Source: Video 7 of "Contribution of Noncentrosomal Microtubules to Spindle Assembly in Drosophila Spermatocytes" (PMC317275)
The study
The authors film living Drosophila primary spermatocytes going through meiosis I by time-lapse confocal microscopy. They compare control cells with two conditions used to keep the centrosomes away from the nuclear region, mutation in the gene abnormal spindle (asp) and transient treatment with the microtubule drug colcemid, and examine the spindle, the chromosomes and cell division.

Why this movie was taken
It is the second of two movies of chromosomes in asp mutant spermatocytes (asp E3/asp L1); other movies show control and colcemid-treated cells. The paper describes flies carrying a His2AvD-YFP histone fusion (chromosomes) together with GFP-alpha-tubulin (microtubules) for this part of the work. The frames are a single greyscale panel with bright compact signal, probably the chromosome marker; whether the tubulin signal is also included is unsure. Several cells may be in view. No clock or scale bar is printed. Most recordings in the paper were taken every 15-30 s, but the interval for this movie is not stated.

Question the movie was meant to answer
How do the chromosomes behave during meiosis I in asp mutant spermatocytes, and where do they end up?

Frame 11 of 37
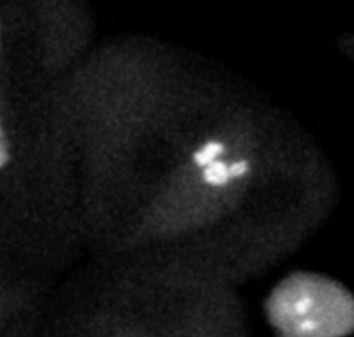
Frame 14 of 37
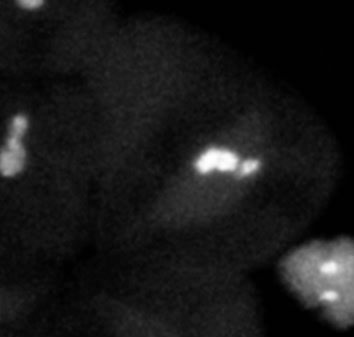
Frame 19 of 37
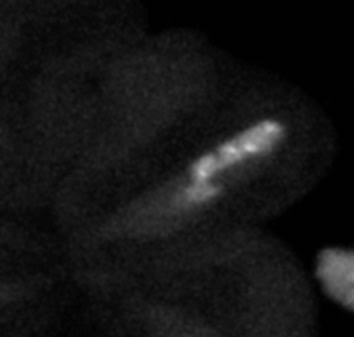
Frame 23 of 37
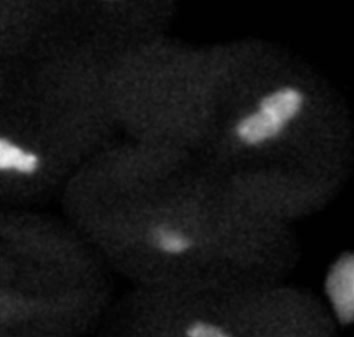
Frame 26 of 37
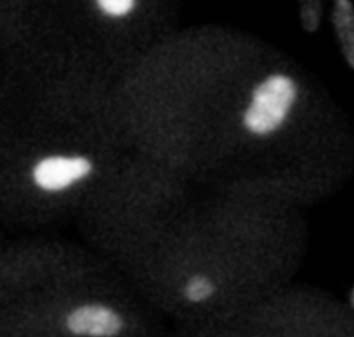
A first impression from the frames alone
Chromatin stretches into a continuous beaded bar, then shortens back into a single mass. Seen: a compact mass opens into two bodies (16), becomes a long bar with several bright knots joined by dimmer chromatin (17-19), smooths (20-21), then shortens and thickens into a two-lobed mass (22-24) without ever parting. Relative to the field, the inner end seems to catch up with the outer end. Inference: homologues or arms may have been pulled both ways while still linked, and the inner attachment then let go, so the chromatin recoiled as an elastic unit. That would be an attempted and failed anaphase inside one half of the division. End-to-end arrangement of two bivalents, or a bar tilting in depth, could look similar.

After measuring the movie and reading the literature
Unsegregated fly chromosomes line up, then round up
In one dividing fly sperm-precursor cell lacking normal Asp protein, most of the chromosomes spread into a four-spotted bar on one side and then shortened into a single round nucleus, which fits the cosegregation the authors already reported for this movie; whether a leftover link pulled them back together was not tested.

What would decide the cause could not be run: no centromere marker, no laser cut, no 3D stack. The shape change is therefore shown; its mechanism is not.

Seen, in 1 of 1 cell followed: a compact mass opens into two bodies (frame 16), spreads into a bar with four foci (17-19), smooths, and shortens without parting. Length rises from 36 to 104 px (frames 15 to 19), then falls to 71 px at frame 23 and 53 px at 28. In frames 20-22 the outer end is still and the inner end moves out, in image coordinates; attempts to register the cell failed.

The shortening has two phases. The second, frames 25-28, looks like ordinary nuclear rounding: width grows from 26 to 33 px at constant area, and 2 of 2 large neighbouring nuclei round at about the same time with little area change, although one of them lengthens again. The first phase, 20-23, is faster (30 px in three frames), loses 12% of projected area, and starts without widening. That part speaks against pure rounding, and fits a pull on the inner end, a furrow push, or some tilt. The view also jumps at 22-23, so a missed interval may exaggerate its speed.

I favour, at about 70%, the authors' own account: homologues split, fail to move to opposite daughters, and enter one nucleus. The paper says this and cites this movie; Figure 5 shows the same for Video 6. Four foci with partial dips between them match two split bivalents, but identity is inferred. Signal between the foci never reaches background, so residual linkage remains possible, and recoil keeps about 17%.

Elsewhere: 1 of 1 other asp movie spreads and regathers, too faintly to show four foci; the colcemid cell's two masses approach from 56 to 40-45 px but stay two; in the control the masses part to 188 px and do not regather. Figures 2, 3 and 6 give spindles, timing and furrow direction, not this chromatin behaviour.

The nearest outside result is the separase work of PMC7529252: normal bivalents stretch briefly before parting, and without separase a massive bridge persists and is often cut. Here the bar lies in one daughter and is not cut. What is left as new is small: the bar form and its two-phase shortening in one asp cell, with an untested possible tether.

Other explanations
1. Linked homologues stretched, then recoil after the inner side lets go (first reader; about 17%). For: frames 20-23 fast shortening, little initial widening, static outer end, continuous signal. Against: four foci with partial gaps; paper says homologues separate; shortening pauses and then becomes ordinary rounding. Not excluded; no measurement here reports tension.
2. Furrow or midzone pushes the inner end outward (about 7% alone; may contribute). For: furrow ingression is visible in 21-22 and a faint spindle link meets the inner end. Against: rounding goes on after 23. Not tested separately from 1.
3. Bar tilting in depth (about 4%). For: 4-8 z sections, and the neighbour that re-lengthens shows orientation matters. Against: for 25-28, widening at constant area; signal falls only 5-10%. Less well excluded for 19-21, where there is no widening.
4. Display or splice artefact (about 2%). Clipping nearly absent in frames 16-24; a skipped interval at the 22-23 jump cannot be ruled out, so speed there is uncertain.

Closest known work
PMC317275 (source, opened): same movie; reports separation and cosegregation into one nucleus. Left over: only the bar shape, its two-phase shortening and the possible residual link.
PMC7529252 (opened, passages): nearest outside work. Control bivalents stretch for 1-2 min before separating; without separase a massive bridge forms during decondensation and is often cut by cytokinesis. Same: stretched chromatin in fly meiosis I. Differs: here the bar lies in one daughter, shows four foci and is not cut.
PMC2562520 (opened, passages): condensin II mutant anaphase I bridges, fixed cells, between masses going to opposite poles.
PMC4042853 (opened, passages): acentrosomal spindles in fly spermatocytes; no chromatin regathering in the passages read.
PMC7405647, PMC8218814 (abstracts only): elastic telomere tethers in crane-fly spermatocytes; a possible mechanism.

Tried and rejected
Clipping as the source of beading: rejected. Dim-cytoplasm registration to remove cell drift: failed, correlation was usually no better after shifting, so end motion is in image coordinates only. Automatic split at frame 18: failed; repeated by hand for length only. Video 6 bar length: too faint.
Withdrawn from my first draft: that shortening is simply gradual at constant area throughout (true only from about 23), and that the small body 'probably leaves whole'. Its signal is 44k at frame 6 and 45-55k in 16, 17, 19 and 20, but 41k, 41k, 36k, 30k, 25k, 29k in 21-26 and 60k at 27, so its content is uncertain. I also withdraw 'not supported' for the recoil idea; it is untested.

